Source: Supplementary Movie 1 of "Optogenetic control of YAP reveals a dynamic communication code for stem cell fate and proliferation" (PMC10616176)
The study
The authors film YAP in living mouse embryonic stem cells, and in other experiments set its nuclear level with a drug-inducible or light-controlled version, to ask how YAP level and timing relate to gene expression, differentiation and proliferation.

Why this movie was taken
It is part of the first description of native YAP, before any manipulation. The cells are E14 with a SNAP-tag knocked into both copies of the YAP gene, stained with the SNAP ligand JF646 and filmed about 1.5 days after the start of directed mesoderm differentiation. No light control is used. Left: confocal images of SNAP-YAP in greyscale (brighter means more YAP), with a clock in hours; magenta outlines the one nucleus being followed. Right: a graph of mean YAP intensity in that nucleus (arbitrary units) against time. Frames are 10 min apart, and the clock runs from 0.0 to 12.4 h. Scale bar 10 µm.

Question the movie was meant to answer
How does the amount of YAP in the nucleus of a single cell behave over several hours during early differentiation?

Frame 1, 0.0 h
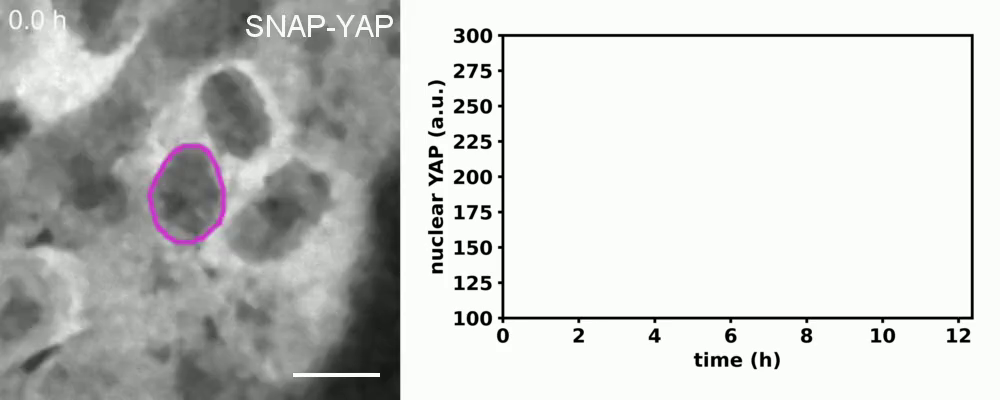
These mouse embryonic stem cells, about 1.5 days into mesoderm differentiation, are holding most of their YAP in the cytoplasm. Each clear nucleus, including the outlined one, is a dimmer oval inside brighter cytoplasm, but it still carries signal well above the cell-free background beyond the colony edge, so YAP is reduced there rather than absent. The darkest patches inside nuclei, clearest in the neighbour nearest the edge, are probably nucleoli, which YAP largely avoids.

From other work, YAP has no DNA-binding domain and acts mainly through TEAD factors. The Hippo kinases LATS1/2 phosphorylate it, favouring 14-3-3 binding in the cytoplasm and, at some sites, degradation. Crowding, cell contacts and tension feed into this control. Because YAP continually shuttles across the nuclear envelope, its nuclear level is a balance of import, export and retention, plus total supply, and could change within minutes. The packed neighbours here fit active Hippo signalling, though the image cannot show phosphorylation.

With both YAP alleles tagged, SNAP-JF646 reports the endogenous pool, provided labelling keeps pace with new synthesis. The trace, still empty, will show whether this nucleus holds a steady YAP level, drifts, or fluctuates over 12 hours; one frame cannot distinguish these.

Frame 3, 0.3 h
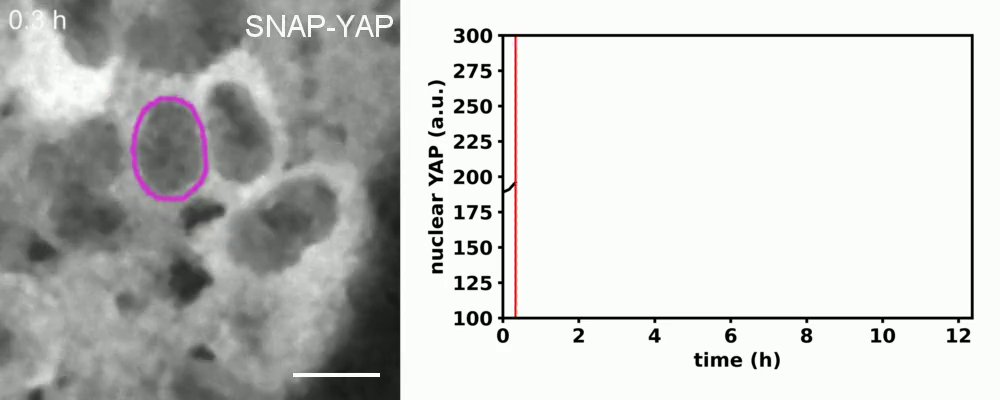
The followed nucleus keeps a nearly constant YAP level while it moves quickly through the colony. The trace starts at about 190 and reaches about 195, a rise of roughly 3% in 20 minutes. That is too small to call a change in import, export or supply, because a slight shift in optical section or outline could produce it. YAP is still lower in this nucleus than in the surrounding cytoplasm.

The nucleus travels about 5 µm away from its edge-side neighbour and draws alongside the upper one. Those two nuclei shift much less, so this is movement within the colony, not stage drift. The nucleus also goes from tapered to a smoother oval, and YAP-poor gaps open behind it, nearly as dark as the cell-free background. They are probably spaces between cells, suggesting that contacts are being rearranged. Contact and tension can tune Hippo signalling in other systems, but no clear nuclear YAP response accompanies the movement yet.

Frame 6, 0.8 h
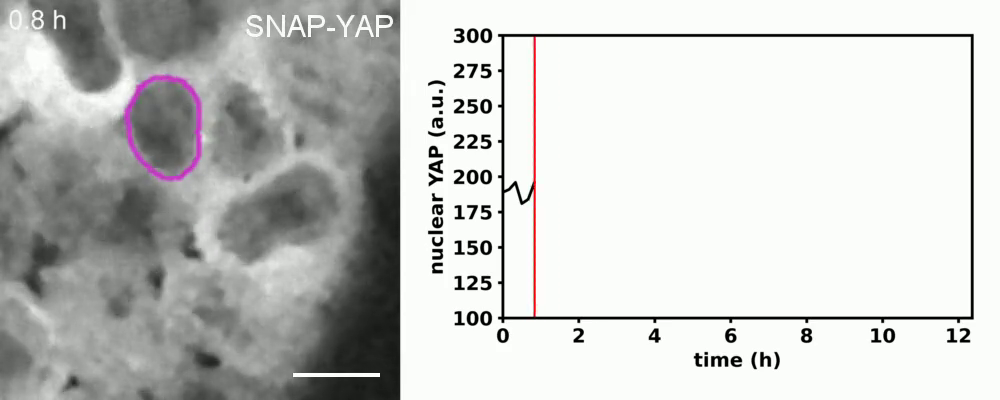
Nuclear YAP in the followed cell is holding around a set level. The trace falls from about 196 to 181 within 10 minutes, then returns to about 196 by 0.8 h. YAP shuttling could produce an 8% dip this fast, but so could a change in focal plane or outline: some brighter cytoplasm now lies inside the outline's lower margin and would raise the mean. The dip is therefore not yet a regulated pulse, and YAP remains lower in this nucleus than in the cytoplasm.

The nucleus slows, tilts and then straightens, shifting only 2-3 µm. The gap just behind it closes and the next one shrinks, so the spaces seen earlier were transient, as neighbours probably spread back into contact. A nucleus in the cell with especially YAP-rich cytoplasm slides closer, yet is itself still YAP-poor, suggesting that abundant cytoplasmic YAP alone does not fill a nucleus. The neighbour alongside blurs, probably leaving the optical section.

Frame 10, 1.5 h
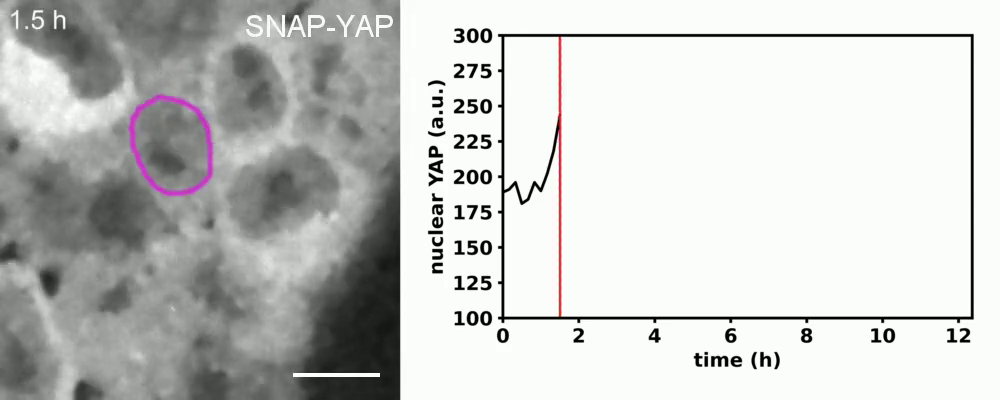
The followed nucleus has left its plateau and is accumulating YAP. The trace climbs from about 190 at 1.0 h to 202, 218 and 245 at 1.5 h, a gain of nearly 30% in half an hour with each step larger than the last, well beyond the earlier wobble. Against its own cytoplasm the nucleus rises from about half to two-thirds of that brightness, so YAP is still excluded, but less strongly. A YAP-poor patch, probably a nucleolus, stands out more sharply as the nucleoplasm around it fills. That argues against cytoplasm simply blurring into the measurement, although a shift in optical section could contribute.

The surrounding cytoplasm does not brighten and dims by only about a tenth, so net import or stronger nuclear retention is more likely than a surge in total YAP. Reduced LATS phosphorylation could cause this, but is not shown. The large edge-side nucleus stays clearly darker than its cytoplasm, so the change is not colony-wide. The nucleus also becomes rounder, but cause and effect are unresolved. The blurred neighbour has sharpened again, so its loss of focus was temporary.

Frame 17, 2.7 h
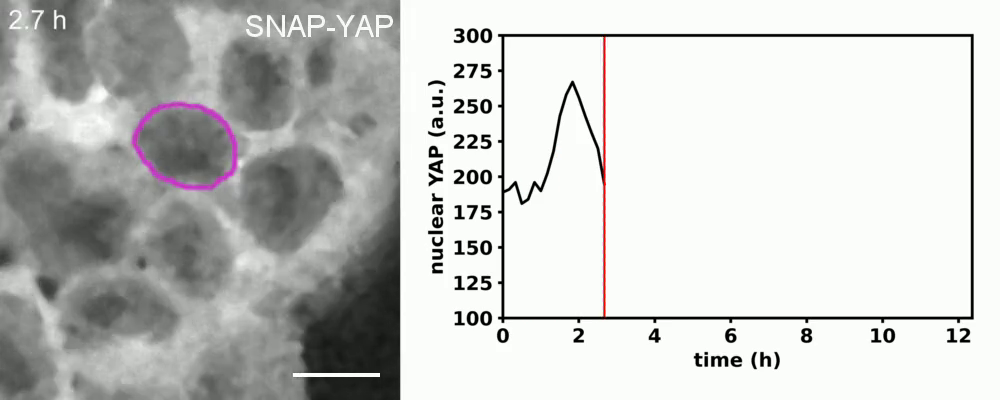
The followed nucleus peaks and then loses YAP quickly. Its level climbs to about 267 at 1.8 h, roughly 40% above the plateau, then falls steadily to about 217 at 2.5 h and drops faster to about 194 at 2.7 h. Rise and fall have each taken about 50 minutes, and the nucleoplasm is again clearly darker than its cytoplasm. The last step is the steepest of the fall, so the level is passing its starting value with no sign yet of settling there.

The surrounding cytoplasm does not dim in parallel, so photobleaching or wholesale YAP degradation is unlikely. Net export or weaker nuclear retention fits better, perhaps through renewed LATS phosphorylation, which is not visible here. A reversal this quick suggests a movable import-export balance rather than a switch.

The nucleus also turns from upright to sideways oval, mostly after the decline began, so this reshaping did not start it. Several YAP-poor nuclei nearby become sharp as YAP falls, so the colony probably shifted in depth; this may exaggerate the pulse and makes its exact size uncertain.

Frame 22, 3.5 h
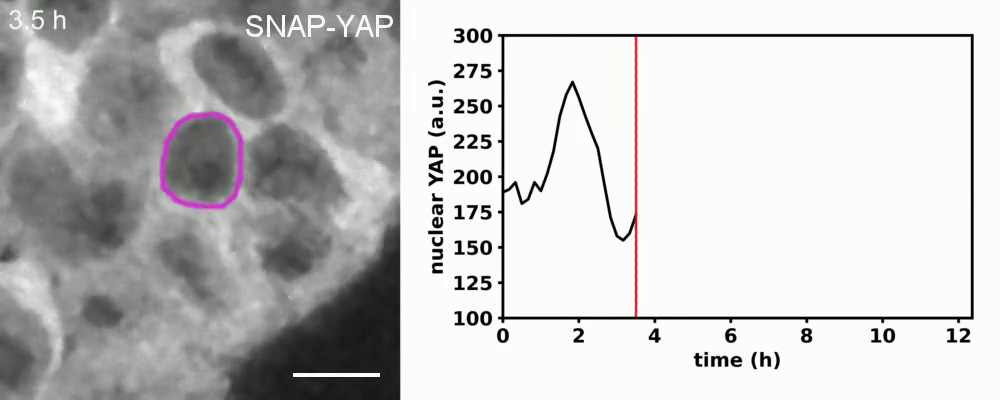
The followed nucleus keeps losing YAP past its starting level, then begins to regain it. The trace drops from about 195 to 158 by 3.0 h, flattens near 155 at 3.2 h, roughly 20% below the early plateau, and climbs to about 173 by 3.5 h.

An undershoot followed by recovery suggests a fluctuating import-export balance, perhaps with delayed feedback, rather than relaxation to a fixed set point. The surrounding cytoplasm stays YAP-rich, and the nucleus falls to just under half its brightness, so the shift is probably again in localisation. A cleaner mid-nuclear section could deepen the trough, and a 12% rise is not yet a second pulse.

The nucleus turns upright again while YAP falls and bottoms out, so orientation does not simply set its YAP level. The colony margin straightens, as edge cells probably rearrange. Brighter bands suddenly cross the edge-side nucleus, probably a fold or an overlapping nucleus; no mitotic stages are visible beforehand.

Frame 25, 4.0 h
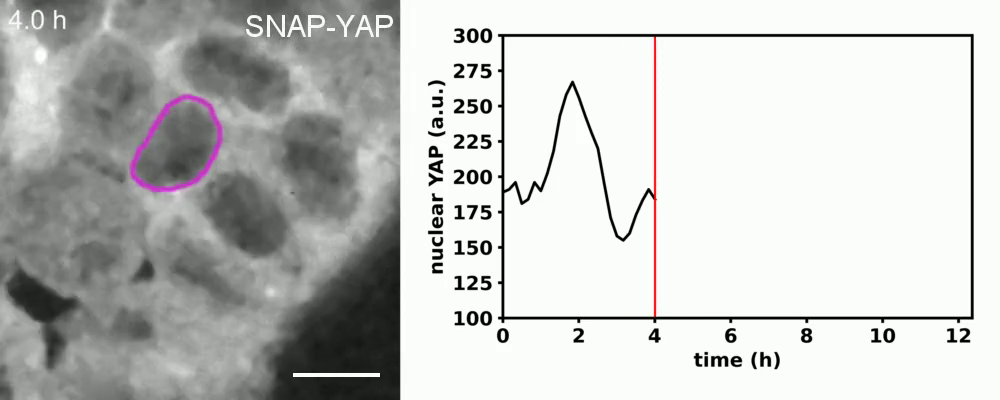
The followed nucleus regains roughly its early YAP level, then stalls. The trace rises from about 173 to 191 by 3.8 h, then slips to 185 at 4.0 h, a step too small to interpret. Recovery from the trough took about 40 minutes, similar to the earlier rise but with less than half its gain, so net import or retention probably increased only modestly. Some bright cytoplasm inside the outline's lower margin may inflate the recovery, and the nucleus remains YAP-poor.

The nucleus meanwhile tilts and moves about 3 µm inward. The two edge-side nuclei draw apart, separated by YAP-rich cytoplasm, so they were two overlapping or abutting nuclei rather than one folded nucleus. Both exclude YAP in every frame as they separate, with no interval of nuclear-cytoplasmic mixing, so a division between frames is very unlikely.

A large inner neighbour loses its nuclear-cytoplasmic contrast over 30 minutes, and cell-free gaps then open beside it. Mitotic rounding with nuclear envelope breakdown could mix its YAP, but so could a shift out of section; no chromosomes confirm it.

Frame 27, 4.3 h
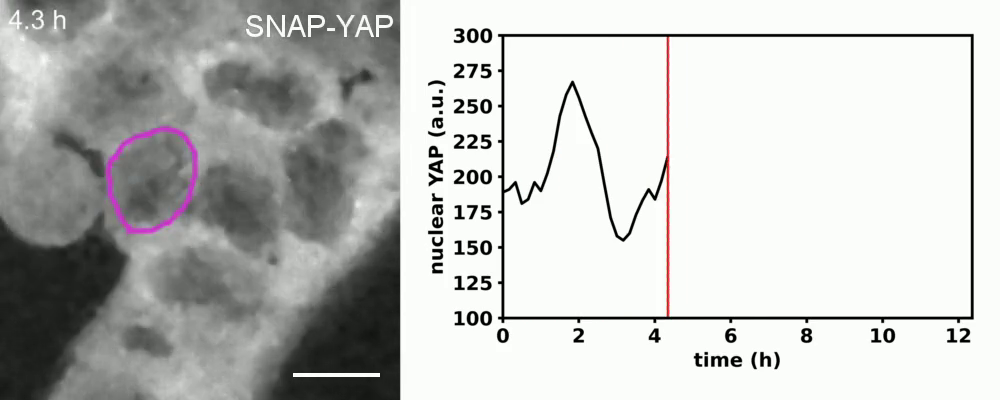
The followed nucleus resumes accumulating YAP, so the stall at 4.0 h was only a pause. The trace climbs from about 184 to 197 and then 214, a 16% gain in 20 minutes and nearly 40% above the trough, passing the early plateau. The nucleoplasm brightens toward its cytoplasm while YAP-poor patches, probably nucleoli, persist. Some cytoplasm inside the widened outline may inflate the gain. Nearby edge-side nuclei stay YAP-poor, again suggesting cell-specific import or retention.

The gaps merge within 10 minutes into a broad cell-free space as inner cells pull away, and the nucleus becomes rounder beside it. Lost contact or altered tension could weaken Hippo signalling, as in other epithelia, but the recovery began before this opening, and a nucleus bordering the same space remains YAP-poor.

On the inner side, a cell is now a smooth sphere about 12 µm across with uniform YAP and no visible nucleus. This strengthens the case for mitotic rounding, although detachment or a section missing the nucleus remains possible.

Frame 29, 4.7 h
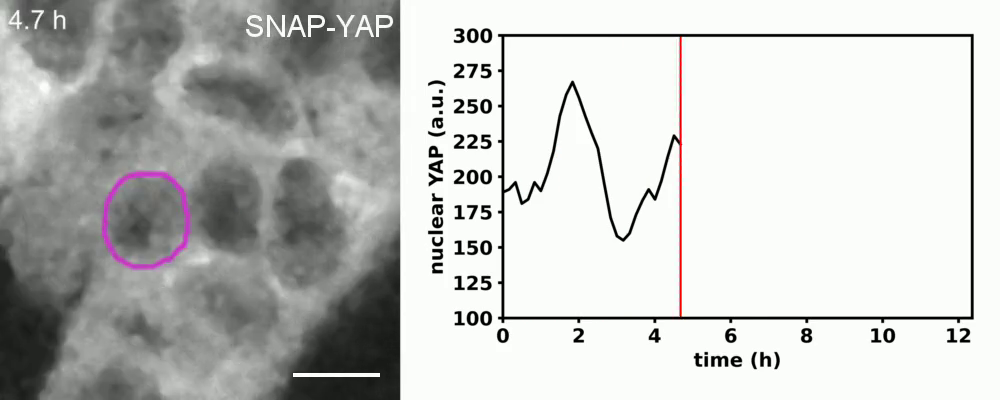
The followed nucleus has probably neared the top of a second YAP rise. Its trace climbs from about 214 to 229 at 4.5 h, then slips to 223, a step too small to call export. Since the trough, nuclear YAP has gained nearly 50% in about 80 minutes, so the recovery has become a substantial second rise, though still below the first peak of 267. A sharper YAP-poor patch, probably nucleolar, remains while the surrounding nucleoplasm is close to cytoplasmic brightness, supporting real nuclear accumulation.

The spherical inner neighbour presses against the followed cell, closing the slit between them, then loses its smooth outline and spreads. Respreading would fit mitotic exit, but no daughter nuclei are visible, so division remains unproven. Restored contact might restrain further YAP entry, but the slit had already closed while YAP was still rising.

The two edge-side nuclei stay YAP-poor. The nucleus below loses contrast as others enter view above, so tissue movement through the section may explain its change.

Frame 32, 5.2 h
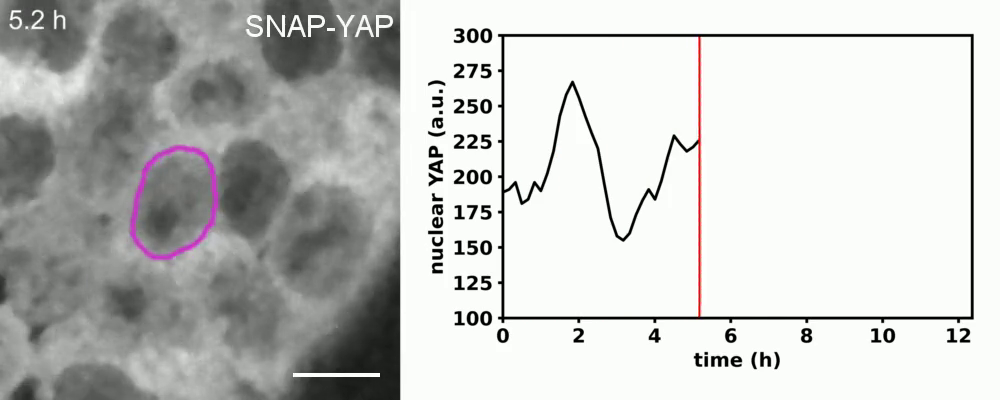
The followed nucleus now holds YAP at a raised level instead of exporting it promptly as after the first peak. The trace eases to about 218 at 4.8 h and recovers to 225 by 5.2 h, changes too small to interpret. Forty minutes after the first peak it had lost nearly 20%; here it has lost almost none, so import, export and retention are probably near balance. The YAP-poor patch, probably nucleolar, stays distinct in bright nucleoplasm.

The broad cell-free space meanwhile closes to a small pit by 5.0 h as inner cells spread back together, without a YAP fall. That weakens simple contact control, though a delayed response remains possible. The nucleus also elongates and moves about 4 µm alongside its immediate neighbour, with YAP steady.

The two edge-side nuclei diverge: the nearer stays YAP-poor, while the outermost rounds up and its nucleoplasm brightens around a dark patch. This may be another cell-specific YAP rise, although a change in section could contribute.

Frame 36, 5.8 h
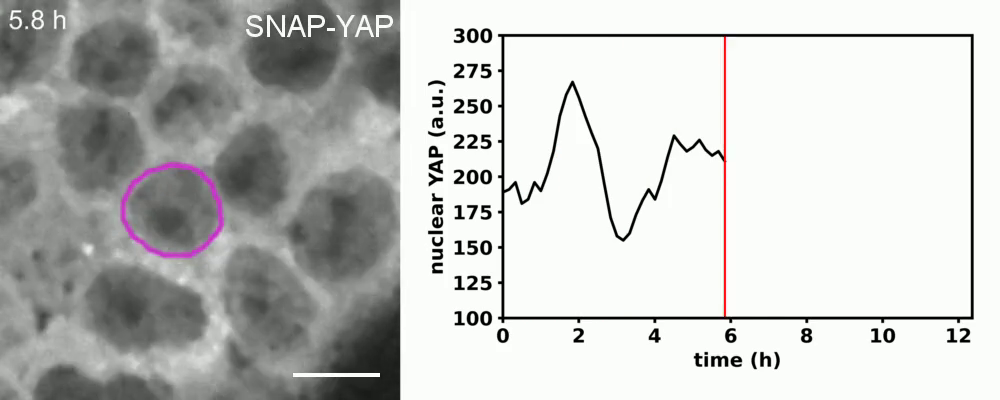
The followed nucleus is still retaining most of its second YAP rise, losing only a little. The trace drifts from about 225 to 215 by 5.5 h and ends near 211 at 5.8 h, a 6% loss in 40 minutes. After the first peak the same nucleus lost YAP several times faster, so export now probably exceeds import only slightly, if at all. A small change in section or outline could also explain the drift.

The nucleus changes from an upright oval to a rounder, slightly sideways one with little YAP response, again separating shape from level. Its nucleoplasm remains brighter than that of several neighbours, which supports cell-specific control.

Well-defined YAP-poor nuclei emerge above and below it where cytoplasm or blurred nuclei lay before, probably as cells resettle through the optical section. The outermost edge-side nucleus is again clearly darker than its cytoplasm, so the rise I suggested there was either brief or a section effect.

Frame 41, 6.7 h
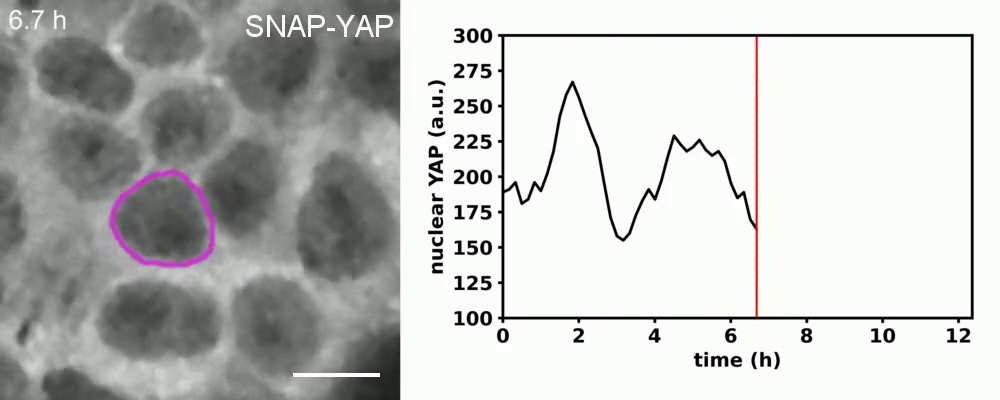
The followed nucleus ends its raised-YAP plateau and clears the second rise. The trace drops from about 211 to 185 by 6.2 h, barely pauses at 189, then falls to 163 by 6.7 h, a 23% loss in 50 minutes that nearly reaches the first trough of 155. The slight loss I played down at 5.8 h was therefore probably the start of this decline.

The nucleoplasm darkens until its YAP-poor, probably nucleolar, patch hardly stands out, while the surrounding cytoplasm stays YAP-rich. This again favours net export or weaker retention over bleaching or loss of total YAP. Two rises with different heights and durations suggest irregular pulsing rather than a fixed clock.

The neighbour just above falls nearly in step. Its nucleoplasm was bright around a dark curved patch until about 6.3 h, then darkens toward the patch by 6.7 h while its cytoplasm stays bright. This may be a second cell losing nuclear YAP at the same time, through a shared cue or by chance, although a changing section could also produce it. Other nuclei beside the followed one stay YAP-poor, so the fall is not colony-wide. The inner upper nucleus pales and its edge blurs, probably because it is leaving the section. No gap or contact change obviously triggers the fall.

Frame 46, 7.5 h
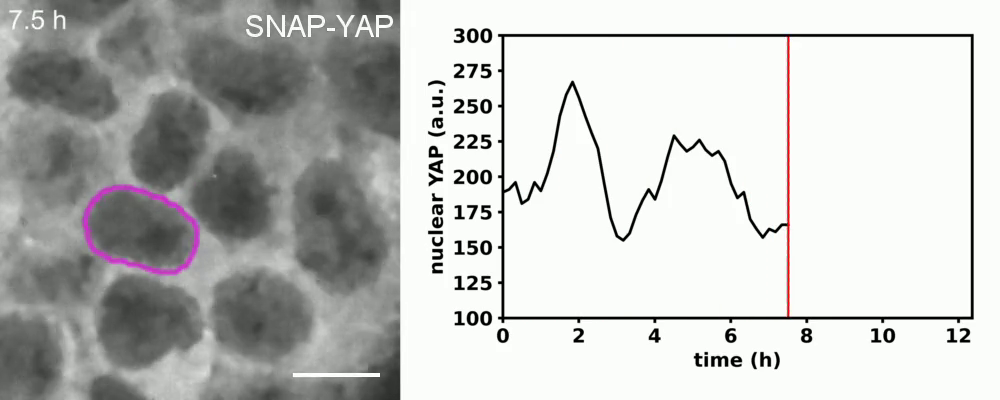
The followed nucleus stops losing YAP and settles at a low level. The trace bottoms near 157 at 6.8 h, almost exactly the first trough (155), then creeps to 166 by 7.5 h, a gain too small to count as a new rise. At both troughs, about 3.6 h apart, the nucleus sits near half the brightness of its cytoplasm, which suggests a recurring low balance of import and export. The cytoplasm has dimmed only slightly between them, so slow loss of label does not explain the rise and fall. Forty minutes after the first trough YAP had already climbed more than 20%, so recovery is slower this time, again pointing to irregular timing.

The nucleus stretches into a tilted oval with little YAP change, and its darkest patch, probably nucleolar, sharpens toward one end.

The nucleus just above, which darkened during the fall, becomes evenly and sharply YAP-poor as it turns upright, so it too remains low. The inner upper nucleus loses its edge and leaves only a blurred YAP-poor patch, best explained by its passing out of the section.

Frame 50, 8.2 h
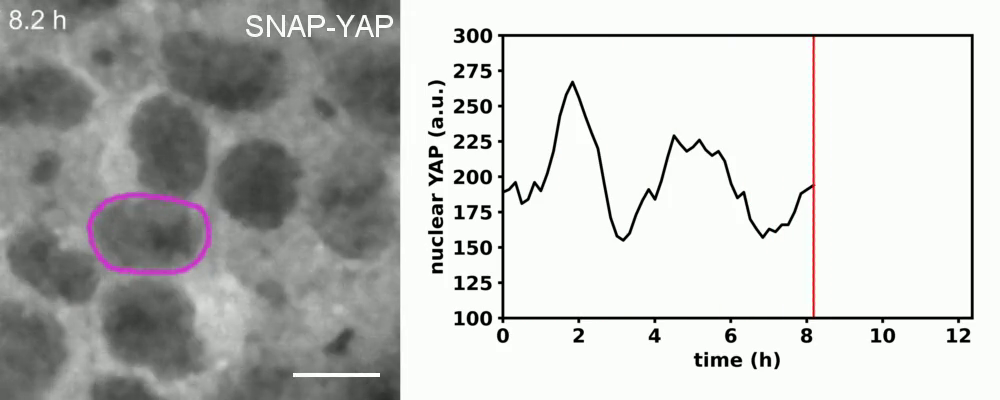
The followed nucleus leaves its low plateau and begins a third YAP rise. The trace climbs from about 166 to 188 by 7.8 h, then slows to 194 at 8.2 h, a 17% gain that puts YAP nearly 25% above the trough and back at its early level. Net import or retention has probably increased modestly. The nucleoplasm brightens only slightly and its dark, probably nucleolar, patch stays distinct, so cytoplasm inside the widened outline may inflate the rise. The adjoining upper nuclei remain YAP-poor, again suggesting cell-specific timing.

A neighbouring nucleus turns angular, then vanishes between 7.8 and 8.0 h while those beside it stay sharp. A dim rounded region about half its width remains, then a patch of about 3 µm, best fitting a nucleus sliding out of section. Nuclear envelope breakdown is possible, but neither rounding nor chromosomes are visible. The inner upper nucleus likewise shrinks to an isolated patch as it finishes leaving the section.

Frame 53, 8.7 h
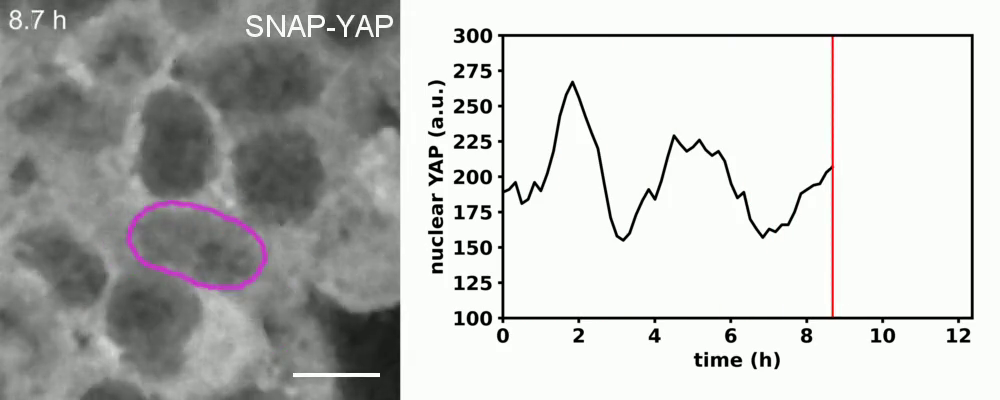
The followed nucleus continues its third YAP rise, but slowly. The trace holds near 195 until 8.3 h, then climbs to 203 and about 207, passing its early level. It has gained about 30% in nearly two hours since the trough, whereas the second rise gained almost 50% in 80 minutes, so import probably exceeds export only slightly. The nucleoplasm brightens around a persistent dark, probably nucleolar, patch, and both upper neighbours remain YAP-poor.

The nucleus stretches, tilts and travels about 5 µm, more than its neighbours. A broad cell-free space opens nearby between 8.5 and 8.7 h, where only small gaps had shown. The YAP rise had already resumed, so this opening did not start it.

The cell bordering that space acquires a smooth, rounded margin, while its nucleus gives way to irregular dark patches and then a small spot. Mitotic entry is possible, but so is loss from the section; no chromosomes are identifiable.

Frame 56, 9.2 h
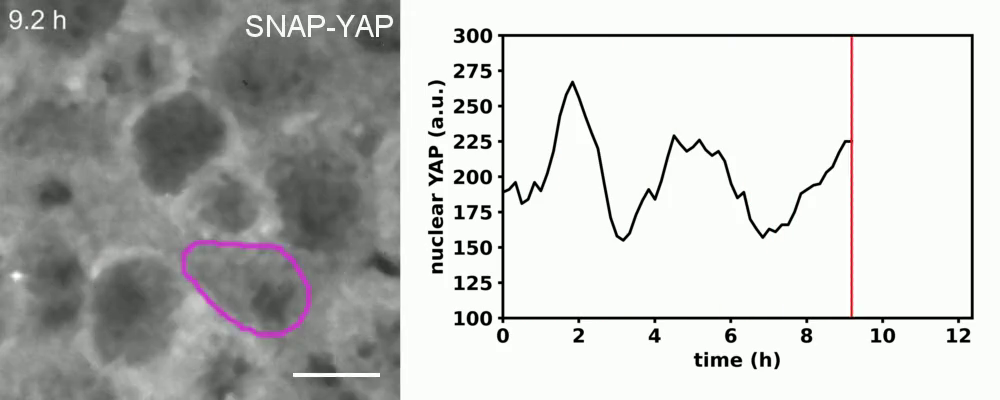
The followed nucleus speeds up its third YAP rise, then levels off. The trace climbs from about 207 to 217 and 225 by 9.0 h, then stays at 225. That is more than 40% above the trough and close to the second maximum of 229, so my view that import only slightly exceeded export held for the early part of this rise. One flat step cannot show whether this is a peak or a pause.

The nucleoplasm is now near cytoplasmic brightness, while neighbouring nuclei remain YAP-poor. The dark patch, probably nucleolar, becomes broader and sharper, which supports real nucleoplasmic gain. Its size, though, could also mean that the tapered outline includes some cytoplasm.

The nucleus travels about 7 µm and turns teardrop-shaped as a small YAP-poor nucleus emerges beside it, probably entering the section. The cell-free space shrinks to a slit between 8.9 and 9.0 h while YAP still rises, so closure causes no immediate loss. The rounded cell beside it loses its smooth margin, probably respreading; no division is visible.

